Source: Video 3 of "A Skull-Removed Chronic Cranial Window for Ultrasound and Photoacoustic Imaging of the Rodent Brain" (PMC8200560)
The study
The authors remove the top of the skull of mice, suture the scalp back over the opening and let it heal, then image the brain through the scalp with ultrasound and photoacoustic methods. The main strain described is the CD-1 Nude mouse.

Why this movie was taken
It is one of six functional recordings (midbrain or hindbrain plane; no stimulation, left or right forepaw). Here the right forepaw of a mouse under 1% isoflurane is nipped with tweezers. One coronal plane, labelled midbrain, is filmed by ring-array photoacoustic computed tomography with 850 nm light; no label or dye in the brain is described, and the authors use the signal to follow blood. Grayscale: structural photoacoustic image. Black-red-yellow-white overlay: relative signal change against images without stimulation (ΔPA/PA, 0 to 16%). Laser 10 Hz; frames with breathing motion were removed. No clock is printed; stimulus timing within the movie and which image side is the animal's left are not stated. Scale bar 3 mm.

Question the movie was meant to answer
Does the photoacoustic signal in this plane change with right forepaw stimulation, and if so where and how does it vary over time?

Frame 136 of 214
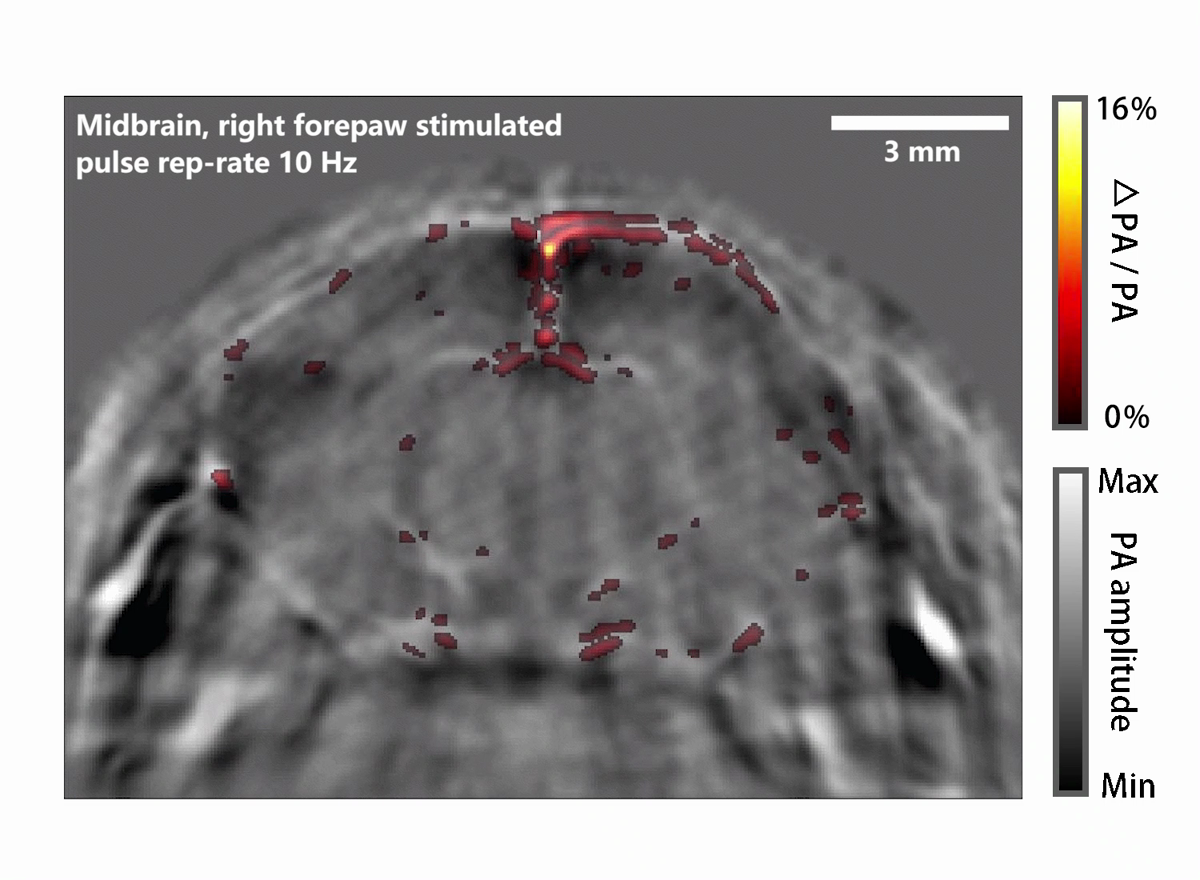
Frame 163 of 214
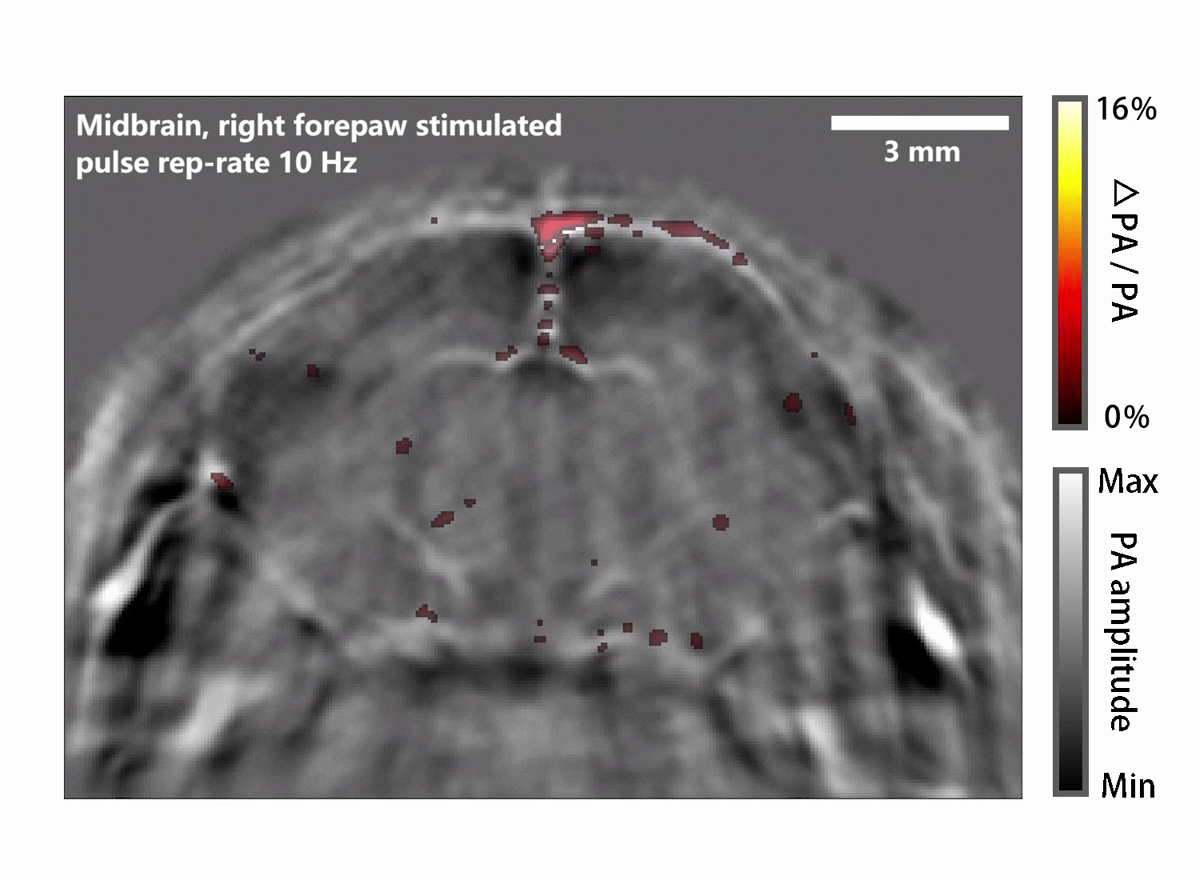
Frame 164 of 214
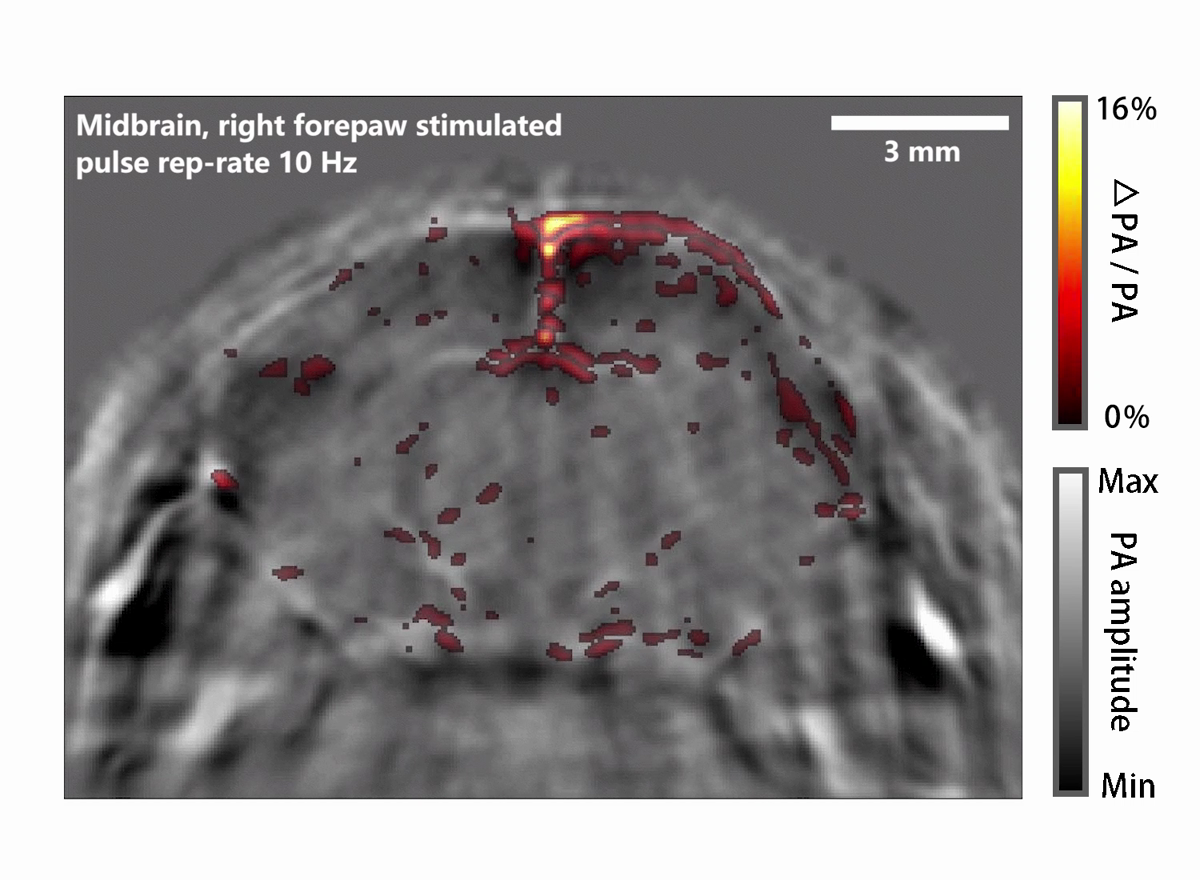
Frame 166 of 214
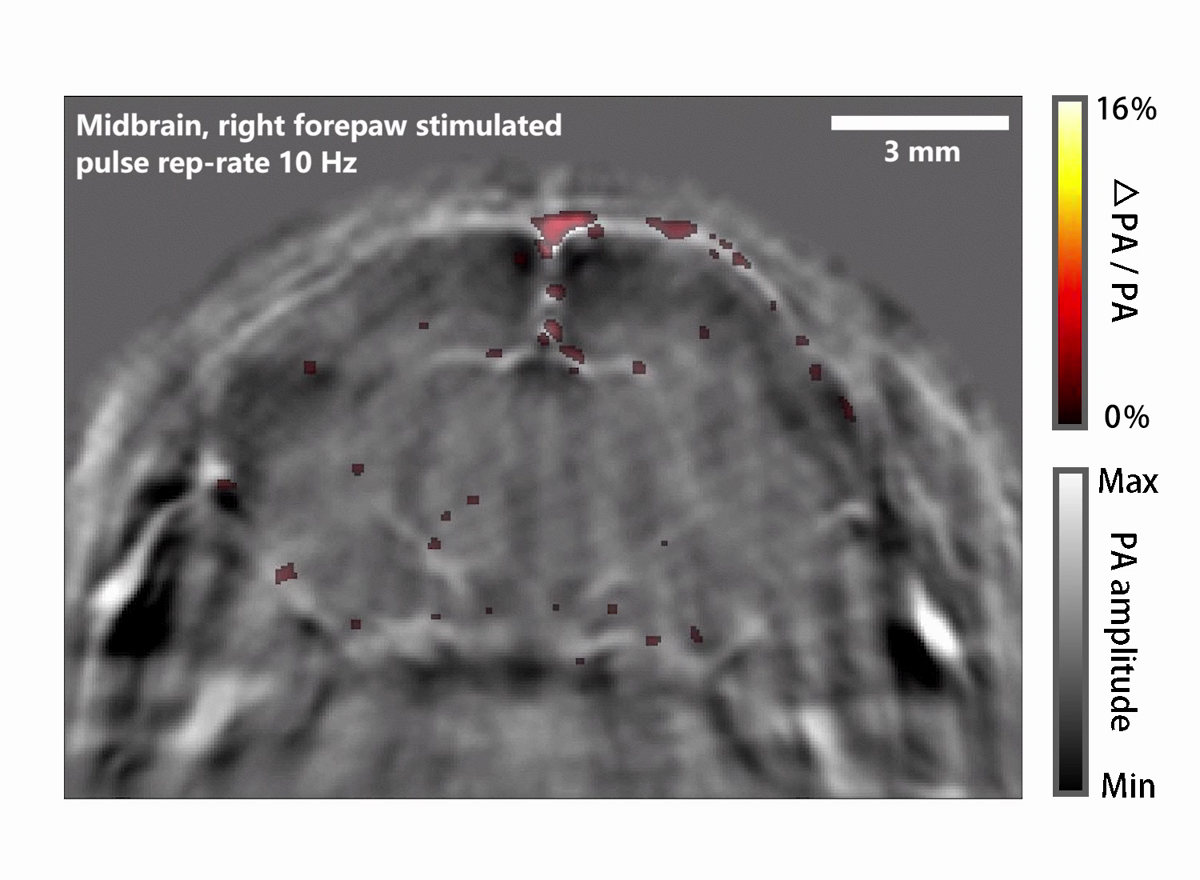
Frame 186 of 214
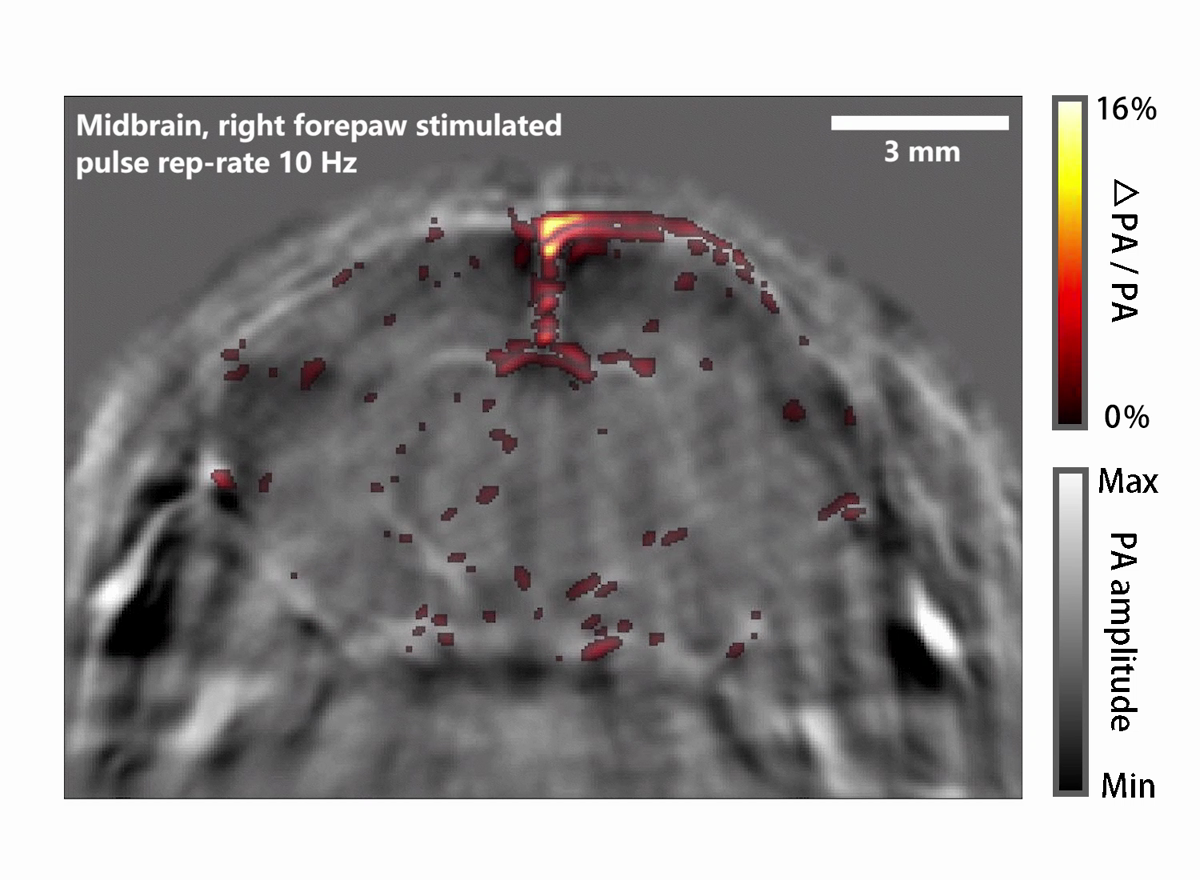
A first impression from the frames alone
A second spatial state recurs: sinus high, neck below it without a rise, flank patch lit and dorsal band single. Seen in frames: usually the sinus and the point below it rise together and the dorsal vessels show two parallel bands. At 122, 158, 163, 166 and 205 the sinus stays raised while the point below largely loses its rise. Tissue beside the upper fissure on the more active side is raised at 122, 158 and 205, and the dorsal rise becomes mostly one band or detached fragments. Among the displayed frames this full pattern is clear only from 122 onward, in line with the noted drift of signal toward the sinus. Inference: one amplitude factor cannot make these reversals. The vessels probably visit at least two positions or calibres, with the second more common later, perhaps through slow settling of the unroofed brain or a change in venous filling.

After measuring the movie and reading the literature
Late "second state" looks partly like motion
In this mouse brain movie much of the coloured "activity" traces the edges of vessels as a small vertical shift would, and a late pattern with a bright sinus and a dark neck is seen in 6 images that all need an added brightness-like change of unknown cause.

What cannot be tested comes first: the raw signed images and any breathing, heartbeat, laser or stimulus record are missing, so the cause of these patterns is inference.

The first reader saw a brain that usually lights up one way, with sinus, the neck under it and paired dorsal bands, and later sometimes another way, with the sinus raised and the neck dark. I recovered approximate percentages from the colours and reduced 214 video frames to about 78 distinct images.

The reversal is real but rare. At 80, 196 and 204 the neck is near 12% against a sinus of 6-7%. At 121 and 124 the sinus is still 5% but the neck is 1.0-1.4%. A raised sinus with a dark neck occurs in 6 of 35 late raised-sinus images and 0 of 23 early ones, in only two runs. The lit flank accompanies 3 of the 6. The flank follows the sinus (r=0.88), so it does not mark the state. The two measures of a late shift give p of 0.08 and 0.09, and the second component appears briefly at frames 6, 50 and 80.

Why two bands? In usual images the colour dips near the brightest points of the midline beads and again at the darkest points between them. Widening would not darken the troughs; a vertical shift with its sign discarded would. That model beat a positive-only one in 70 of 72 strong images, and the fit named the right display on synthetic shifts. Against it: at best half of the variance is explained; a one-sided gradient does as well on the septum (0.79 vs 0.76); two of the six second-state images prefer positive-only and one is a tie; the resting movie favours the unsigned model in only 2 of 15 images. The paper does not mention rectification.

The second state needs a brightness-like term: in 6 of 6 images gain and upward shift share a sign, as in 22 of 27 late and 2 of 14 early informative images. On one slope the two add, on the other they cancel, which can explain the dark neck. Whether the term is blood, laser energy or movement through the plane is unknown; the overlay is zero over bone and scalp.

Both other stimulated movies examined hold several patterns, but not demonstrably this one. So 'more than one component' survives in this movie. Two discrete positions, calibre change and slow settling do not follow. The result is mainly a caution that residual motion may shape this map; reading breathing from edge differences is already known (PMC5974565).

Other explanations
1. True vessel widening or calibre change. For: two-sided bands. Against: predicts no trough minima; median R2 0.12-0.14. About 10% as main cause.
2. One amplitude factor plus display threshold. Against: in 119-124 sinus and flank are lit with the neck off, in contrast to 80 and 204; gain is needed there. About 5%.
3. Blood-volume or venous rise as the gain-like term. For: sinus rise. Cannot be separated from 4 and 5. About 25% for that term.
4. Laser energy error. Against: normalised to an ink tube. Scalp and lateral bone cannot test it because the overlay is exactly zero there. About 15% for that term.
5. Out-of-plane motion or rotation. For: left-right asymmetry. Not fitted. About 45% for that term; remainder unknown.
6. Positive-only display of a signed shift. For: fits 163, 168, 44, 99 and 179 better, and movie 1. Against: 70 of 72 strong images. About 30%.
7. Slow settling of the unroofed brain. Against: usual-state peaks persist at 182, 196, 204; late trend p 0.08-0.09. About 10%.

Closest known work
Nearest: PMC5974565 (opened), tomographic breathing detection in photoacoustic imaging of anaesthetised mice. Same: frame differences carry edge mismatch when tissue moves, and breathing can be read from them. Differs: a breathing-rate method, not a functional brain map. Left as new: only the application to this movie and the sinus/neck reversal.
PMC13342594 (opened): synchrotron CT of living mice using image subtraction to show motion; no cyclic ventricular-wall displacement detected, which does not support large cardiac brain motion in an intact skull.
PMC7168898 (opened): human brain displacement of 8-263 micrometres by ultrasound; human, not photoacoustic.
PMC12796235 (abstract only): motion score for handheld optoacoustic data.
PMC11123205 (abstract only): motion artefacts in fibre haemodynamic recordings.
No paper found analysing this movie.

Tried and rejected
Displacement in the grayscale (a still). Gain-only, widening and second-derivative models. Flank as a state marker (tracks sinus, r=0.88). Lateral bone or scalp as motion/laser control (overlay exactly zero). Periodicity: spectral power is spread, largest 14% at 0.449 cycles per distinct image, and removed frames make timing unreliable. Baseline comparison between movies (planes or framing differ).

